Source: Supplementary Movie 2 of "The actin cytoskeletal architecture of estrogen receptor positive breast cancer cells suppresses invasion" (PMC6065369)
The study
The authors ask how estrogen and the estrogen receptor (ER) affect the movement, invasion and actin cytoskeleton of ER-positive human breast cancer cells, using drug treatments, live imaging of cultured cells and patient tumour samples.

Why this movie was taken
It tests in a second ER-positive breast cancer line, T47D, what the authors had examined in MCF7 cells: the activity of the cell edge when ER is stimulated or inhibited. Three labelled panels, side by side: Control (left), Estrogen (middle; estradiol, 10 nM in the methods) and Tamoxifen (right; an ER inhibitor, 1 µM in the methods). The methods describe imaging 72 h after plating, with drugs renewed every 24 h. The exact medium of the control is not given for this movie. Images are differential interference contrast (DIC), with no fluorescent marker; grey relief shows cell outlines and surface. Acquired at 1 frame per second; the printed clock runs from 0 to about 26 min, so the 399 frames in the file appear to be a subset. Scale bar 10 µm.

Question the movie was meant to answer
Does the behaviour of the cell edge differ between control, estrogen-treated and tamoxifen-treated cells, and if so, how?

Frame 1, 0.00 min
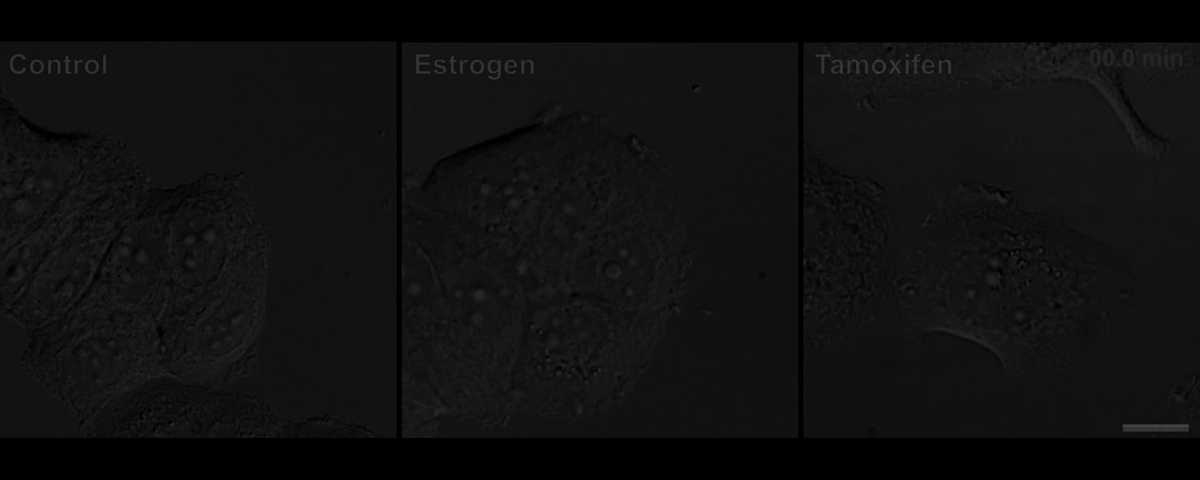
T47D cells are epithelial breast cancer cells that hold together through cell-cell junctions, so mainly the edges facing open substrate are free to move. At such an edge, Arp2/3-branched actin can push the membrane out as a lamellipodium, while myosin contraction and contractile actin bundles restrain it; where a protrusion fails to adhere, it can fold back as a ruffle. ER is mainly a nuclear transcription factor, so three days of culture with renewed drug leaves time for estradiol or tamoxifen to change which actin regulators the cells make. The movie asks whether this shifts the balance between pushing and restraint.

At the start, the control cells form a tight island, with junctions visible between neighbours and prominent nucleoli in the nuclei. The estrogen-treated cells also sit in a cohesive group, and their shared free margin bows outward in a broad arc with only small irregularities. The tamoxifen field shows a more separate cell, with a raised fold on its upper margin that may be a ruffle and a concave, thick lower edge that suggests tension between adhesion sites; a nearby cell extends a long process. DIC shows relief, not actin, and one still cannot tell an active edge from a static one. With so few cells per condition, these shape differences could simply reflect crowding.

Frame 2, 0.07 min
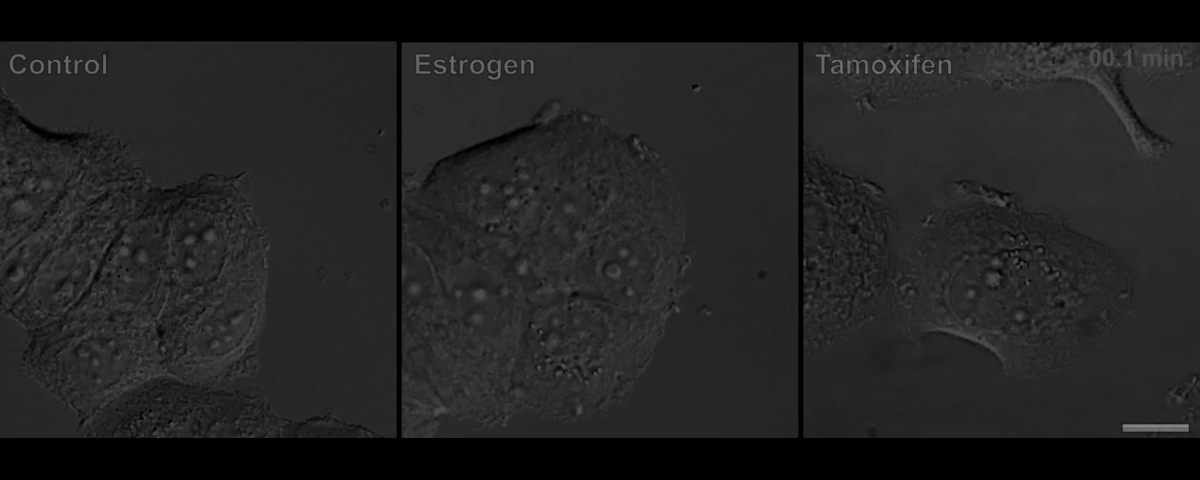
No cell visibly advances, retracts or ruffles over these four seconds, and the overall brightening is the video fading in, not a cellular response. This is expected: lamellipodia in other epithelial cells typically move at up to a few micrometres per minute, so even an active edge would shift by only a fraction of a micrometre here. The stillness therefore doesn't yet separate restrained edges from pushing ones in any of the three conditions.

The clearer view does show how the tamoxifen-treated cells are arranged. The central cell thins from its granule-rich middle to a low, faint margin, with the raised fold confined to one stretch of its upper edge. The neighbour's long process ends in a splayed foot, which is probably adhering to the substrate; it could be a new extension or a tail left behind by movement, and only its later direction of travel will tell.

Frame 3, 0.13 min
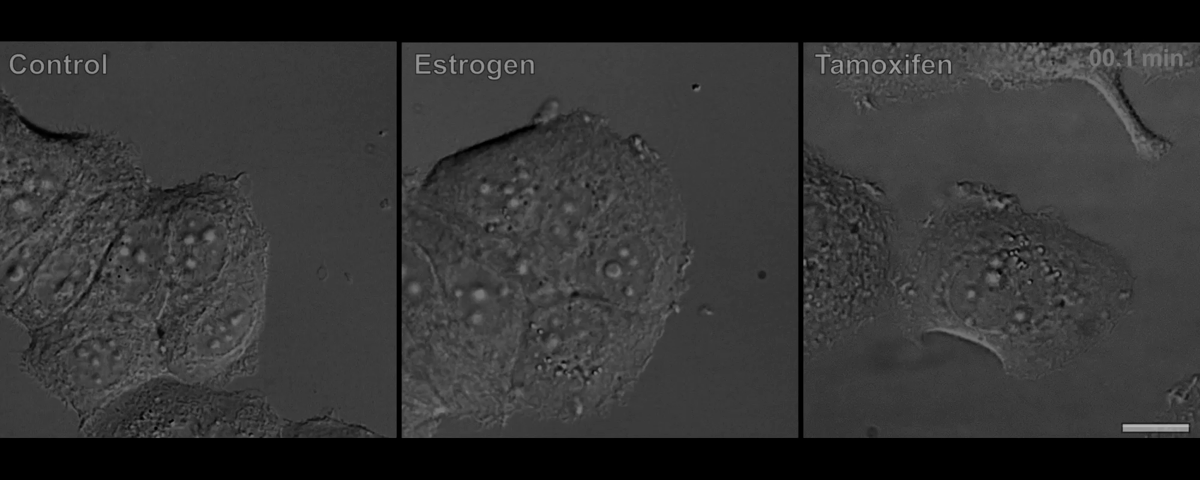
The main cell margins hold their positions for another four seconds, but the tamoxifen-treated central cell may be reshaping one small stretch of its edge. Beside the established upper fold, just past a notch in the margin, a thin, nearly flat line of membrane now looks like a small flap a couple of micrometres long, lifted slightly outward. This would fit a thin, poorly attached bit of lamellipodium starting to ruffle: a loose fold can flick within seconds, whereas steady actin-driven advance would barely show over this time. The rising brightness of the fade-in could exaggerate the change, so it needs to persist or travel before it counts as a ruffle.

The neighbour's process and splayed foot have not moved, nor has the concave lower edge, consistent with stable anchorage. The control and estrogen-treated groups show no clear edge movement, so one possible flap says nothing yet about a drug effect.

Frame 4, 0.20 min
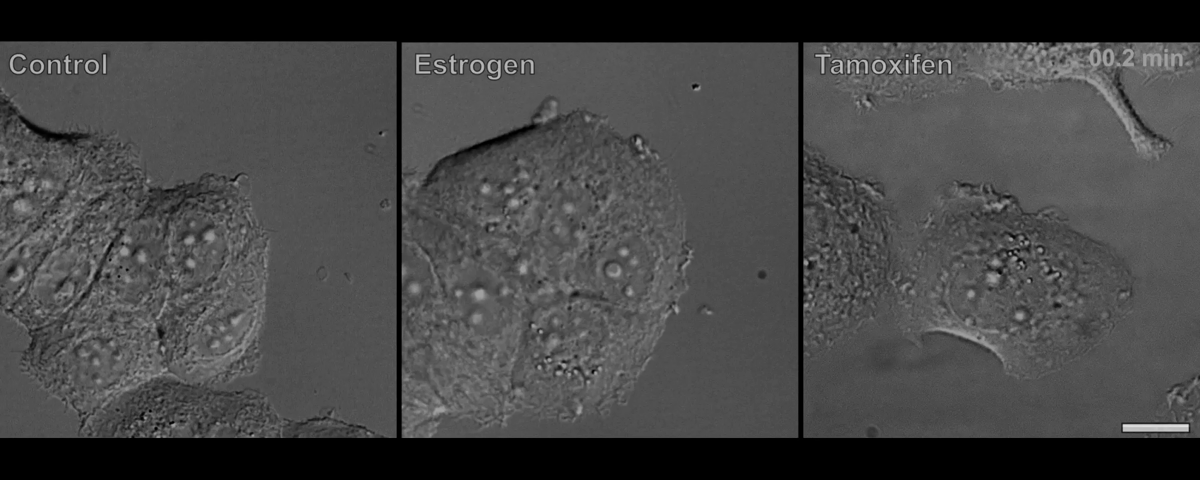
The small flap on the tamoxifen-treated central cell has persisted, which makes a real membrane fold more likely than a fade-in effect. Beside the notch, its nearly flat line now looks like a low, rounded lobe about 4 µm long, while the smooth margin next to it has stayed put. A local patch of branched actin, pushing membrane that isn't firmly attached, would probably lift it this way. A slack fold changing its tilt would look similar, and the improving contrast may account for some of the apparent growth. The lobe has not clearly travelled inward, as a mature ruffle often does in other cells, so this is at most an early ruffle.

The neighbour's splayed foot and the concave lower edge still hold their places, so any activity is confined to one patch rather than moving the whole cell. The control and estrogen-treated margins show no clear displacement; twelve seconds remains too short to compare treatments.

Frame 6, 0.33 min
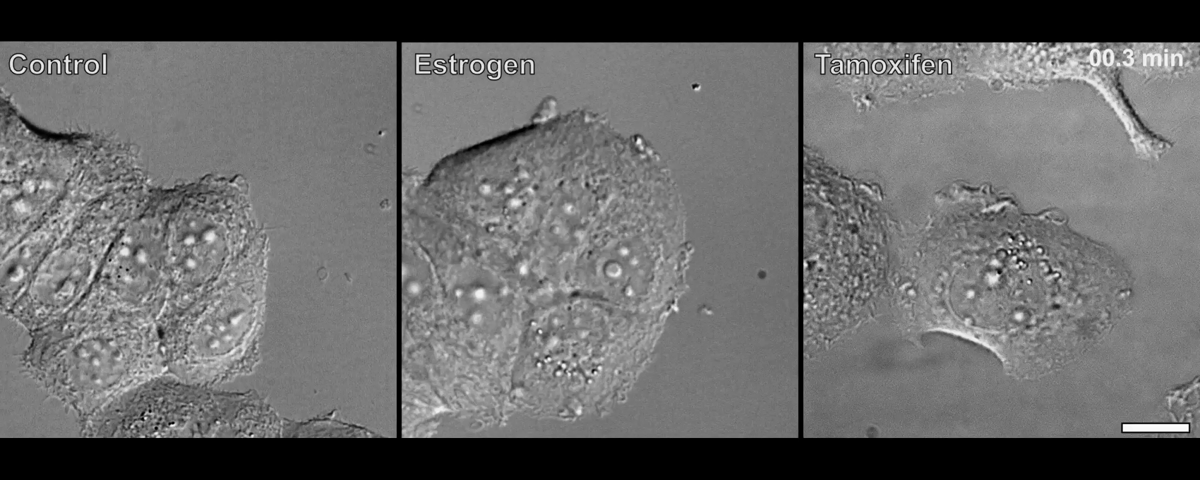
The tamoxifen-treated central cell keeps remodelling the same patch of its upper edge. The low lobe beside the notch has become a rounded, closed loop standing about 2 µm off the margin, but it is no longer along the edge than before. Its changing outline, and not just its contrast, points to membrane curling up or filling out in place. A lamellipodial flap that failed to adhere and is starting to fold back is one likely cause. The smooth, rounded contour also allows a small bleb, in which pressure lifts membrane away from the actin cortex. Travel inward would favour a ruffle, while rounding up and then shrinking back would favour a bleb.

The established fold across the notch may also be reshaping slightly, but the neighbour's splayed foot and the concave lower edge stay anchored. The control and estrogen-treated margins still show no clear displacement, so this is local activity in one cell, not yet a treatment difference.

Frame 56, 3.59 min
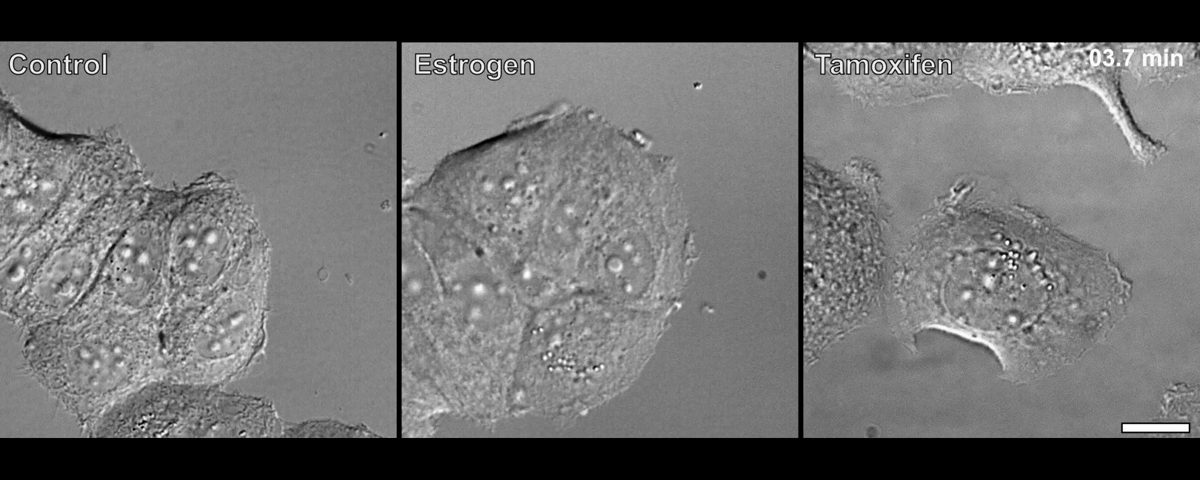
The tamoxifen-treated central cell is now ruffling along much of its upper margin, beyond the original patch. A straight ridge stands on the shoulder facing the neighbour at 1.0-1.5 min, a thin, scalloped sheet replaces the early folds by about 1.4 min, then a curled loop rises near 3.1 min and a compact, upright fold now. Folds form up to 4-5 µm out and sweep back toward the cell body within a minute or two. That inward travel identifies them as lamellipodial ruffles, probably branched actin pushing membrane that adheres poorly, and not blebs. The tip facing away from the neighbour gains a raised rim, and the adjacent cell ruffles at its upper corner from about 0.6 min.

On its opposite side the central cell is slowly retracting: the concave edge has drawn in by about 1 µm and lengthened from roughly 14 to 16 µm between its two ends, as a contractile edge might. The other cell's splayed foot keeps its place on the substrate.

In the estrogen-treated group, a narrow strip emerges beyond the straight, thick margin from about 2 min, and the stubby projection beside it flattens by 3.6 min. Control cells also fold repeatedly at their free corners. Tamoxifen builds the longest folds so far and the estrogen arc is the quietest, but crowding differs.

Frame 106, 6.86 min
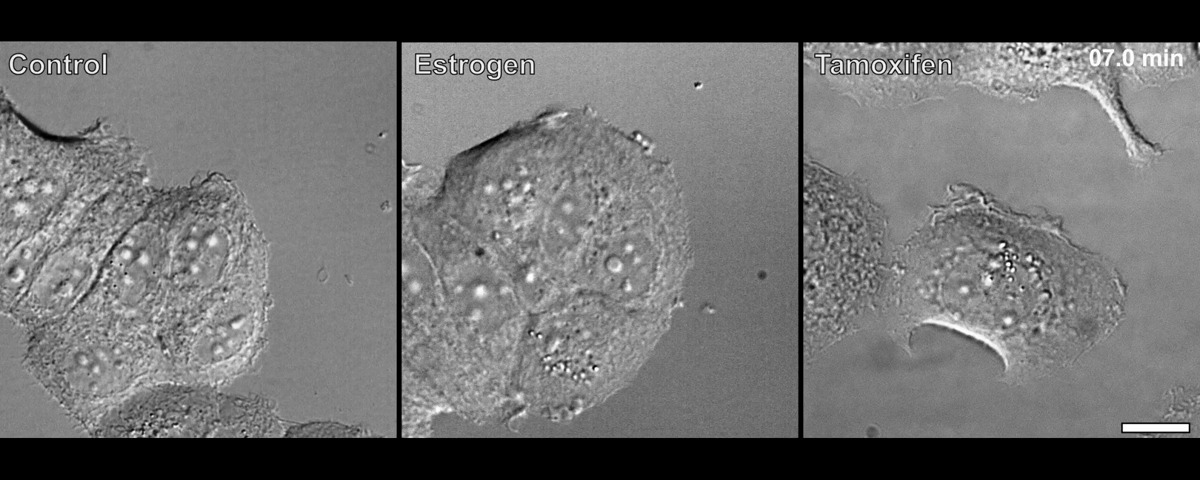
The tamoxifen-treated central cell keeps cycling through protrusion and collapse along its upper margin. The compact fold spreads into a thin sheet by about 4.1 min, bunches up by 4.7-5.2 min, spreads again at 5.75 min, then crumples into a ruffle that now runs along much of that margin. Each fold sweeps inward, and repeated folding every minute or two without net advance suggests that branched actin keeps pushing, probably faster than adhesions can secure the sheet. The concave edge meanwhile retracts by another micrometre or so while its end near the neighbour holds, so the cell is slowly giving up ground on its other side. Activity isn't uniformly rising, as the adjacent cell's corner ruffle subsides.

The estrogen-treated group also ruffles, more narrowly: a flap raised beyond the straight margin at 5.75 min lies back along it by 6.86 min. At that margin's far end the cell edge steepens and withdraws by a micrometre or two, perhaps under contractile tension, while its neighbour raises a fold beside the gap. Control ruffles stay at the free corners, though they recur often. Tamoxifen still shows the broadest ruffling, but in essentially one cell.

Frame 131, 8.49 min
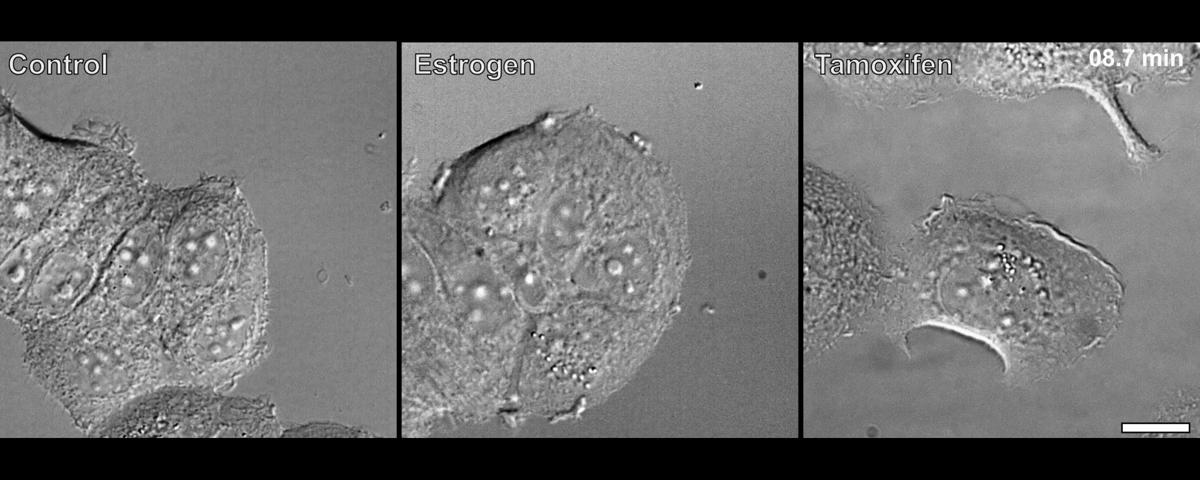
The tamoxifen-treated central cell goes through another protrusion-and-fold cycle, now reaching further around its edge. Its crumpled upper ruffle compacts, then a thin, faint sheet spreads beyond it, and within about half a minute the sheet's outer rim lifts into a continuous ridge running to the tip away from the neighbour. A small fold on the lower side of that tip appears and subsides. Branched actin probably keeps rebuilding the sheet while its front fails to stay attached. The concave edge continues its slow retraction, now about 18 µm from end to end, with its end near the neighbour still fixed; the splayed foot holds.

The estrogen-treated group remodels mainly at the ends of its thick, straight margin. The neighbour's fold beside the gap stands up, then collapses against the corner and lies along the margin as a short ridge, while the margin between barely moves, consistent with contractile restraint there.

Control ruffling no longer looks uniformly small: one free corner builds a ruffled lobe several micrometres wide. That narrows the apparent contrast with tamoxifen, although the tamoxifen ruffle still spans more edge.

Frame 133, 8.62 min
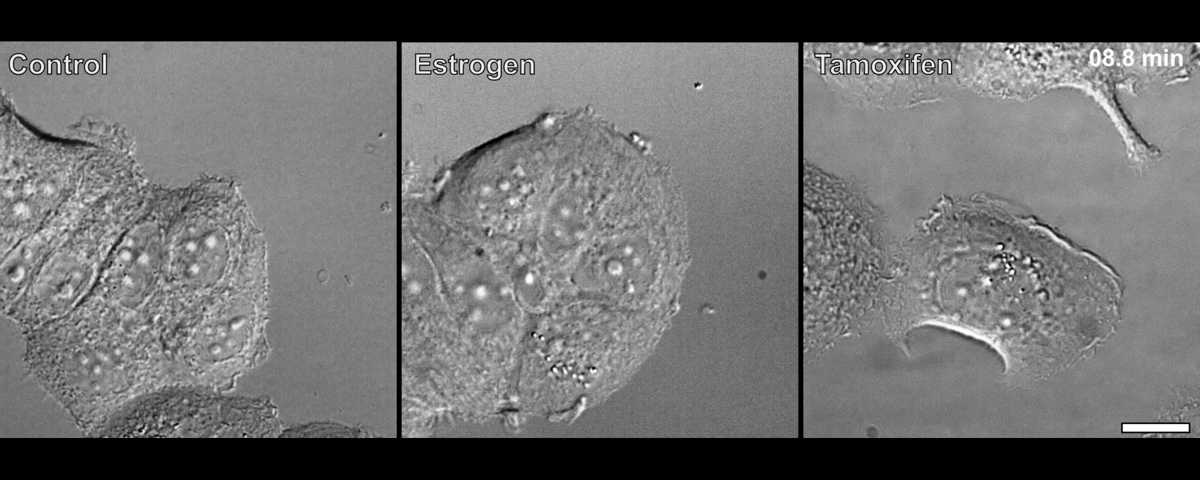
None of the three groups completes a protrusion or fold over these eight seconds. The tamoxifen-treated central cell keeps the raised ridge along its upper margin, with the faint sheet still spread beyond its middle stretch. The ridge neither sweeps inward nor collapses, so this fold outlasts several seconds, in keeping with the minute-scale cycles seen so far. Its concave edge and the other cell's splayed foot also stay anchored.

The control island shows a finer kind of edge structure. One free corner carries short, hair-like projections about 1 µm long, which could be small filopodia supported by actin bundles or retraction fibres left by an earlier withdrawal; they barely move here, so the two can't be told apart. A faint second line along the adjoining slanted margin may be a slight fold, but is too small to count as ruffling. The estrogen-treated margin also holds, with only slight reshaping of its end folds. This interval doesn't change the comparison between treatments.

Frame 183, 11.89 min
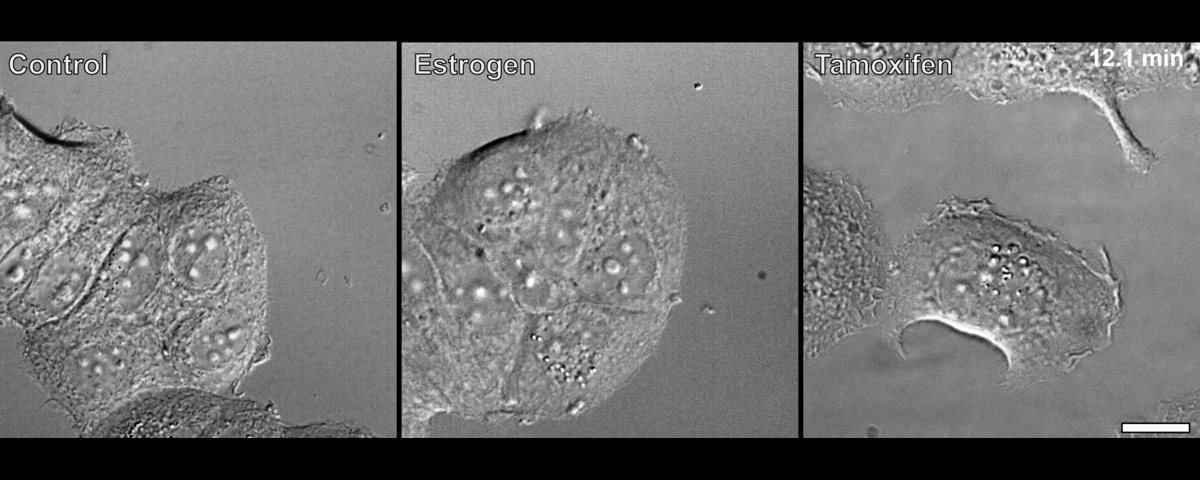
The tamoxifen-treated central cell disassembles one ruffle and builds another. By 9.9 min on the movie's clock its continuous ridge has broken into patches, leaving a faint, thin sheet toward the tip. By 11.6 min a scalloped rim has risen from the upper margin to that tip, and by 12.1 min it has crumpled, with an upright fold at the tip. This fits renewed branched-actin protrusion that again fails to adhere, since the cell gains almost no ground there. A cell at the edge of the field also raises a curled fold near 9.9 min, so the activity is less confined to one cell than I said.

The concave edge retracts by about another micrometre and now spans some 20 µm, leaving a thin horn attached near the neighbour. That steady withdrawal, opposite the ruffling margin, would fit myosin-driven contraction of a rear. The other cell's splayed foot shows no convincing movement over the substrate.

Estrogen-treated cells lift a small flap at one end of their thick margin, while their broad arc stays nearly still. Control cells keep a ruffled lobe at one free corner and reshape folds a few micrometres long at others. The sharper junctions and nuclei in both groups probably reflect focus drift. Tamoxifen still shows the widest ruffling, but the differences in crowding remain.

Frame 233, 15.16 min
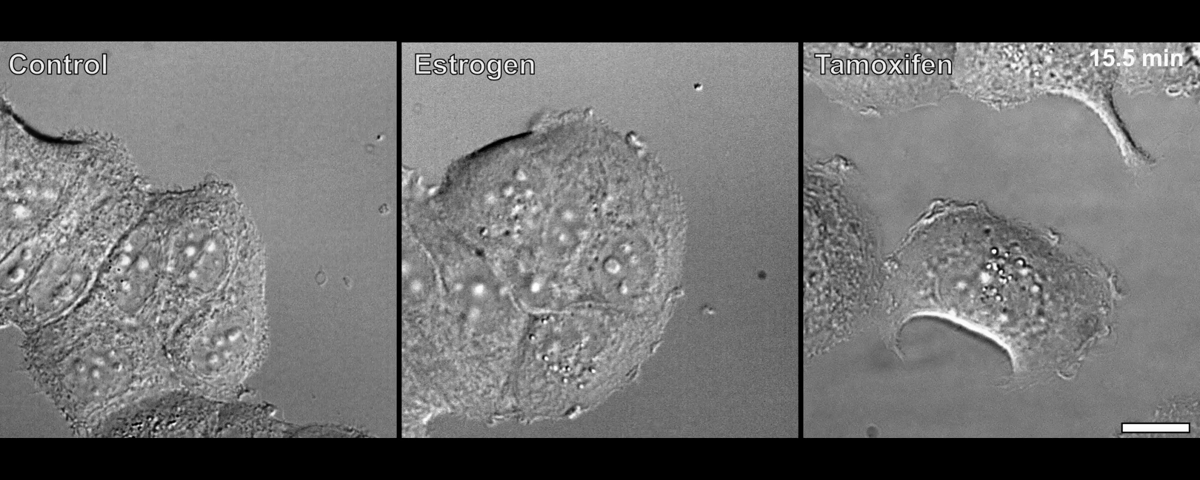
The tamoxifen-treated central cell moves its ruffling along its edge, toward the shoulder facing its neighbour. By the movie's clock, its crumpled upper fold relaxes at 12.7-13.8 min into a thin, fringed sheet; folds then rise on that shoulder at 14.3 min and join into a continuous ridge by 14.9 min that extends toward the neighbour by 15.5 min. The lower side of the opposite tip raises ridges too, at 12.7-13.3 min and again at 14.9 min, and a faint sheet beside them has crumpled by 15.5 min. Branched actin is therefore probably being restarted at different sites rather than sustained at one front.

The cell gains little ground at these ruffles while its concave edge retracts by a further micrometre, so it is becoming crescent-shaped. The adjacent cell's corner also ruffles again from about 13.3 min and stays active, strengthening the case that this isn't one cell's quirk.

The estrogen-treated flap collapses into low folds while the broad arc stays nearly still. In the control island, the lower free corner's fold subsides, so that corner is now quieter and the contrast with tamoxifen widens again, though crowding could still explain it.

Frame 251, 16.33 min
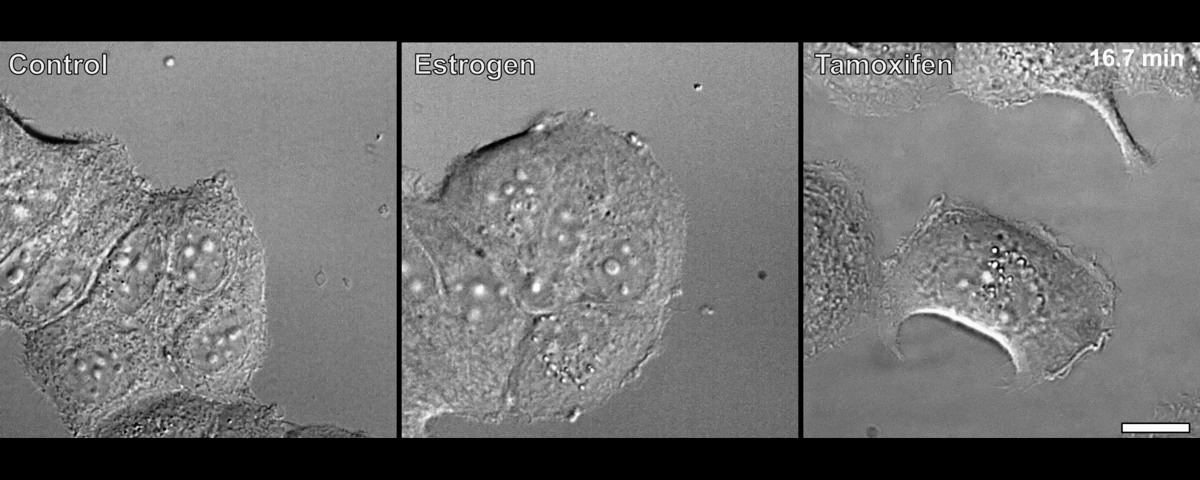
The tamoxifen-treated central cell now ruffles most strongly around the tip away from its neighbour and along that tip's lower side, where short ridges had risen earlier. By the movie's clock, a thin sheet spreads there by 16.1 min. Its rim lifts at 16.3 min, becomes a nearly straight ridge close to 10 µm long by 16.5 min, and is crumpling at 16.7 min. Spreading, then lifting within about half a minute, again suggests actin pushing outpaces attachment. Meanwhile the shoulder ridge facing the neighbour breaks up, briefly raises an upright fold and shrinks to a small peak, and the adjacent cell's corner ruffle subsides. The concave edge goes on retracting, by about half a micrometre, with its horn near the neighbour still attached.

The estrogen-treated arc is less still than I said: low folds a few micrometres long rise along its lower part. The folds beside the thick margin only rearrange. The control island sharpens one free corner into a small, spiky fold, so all three groups can ruffle, but tamoxifen's folds remain the longest and most changeable.

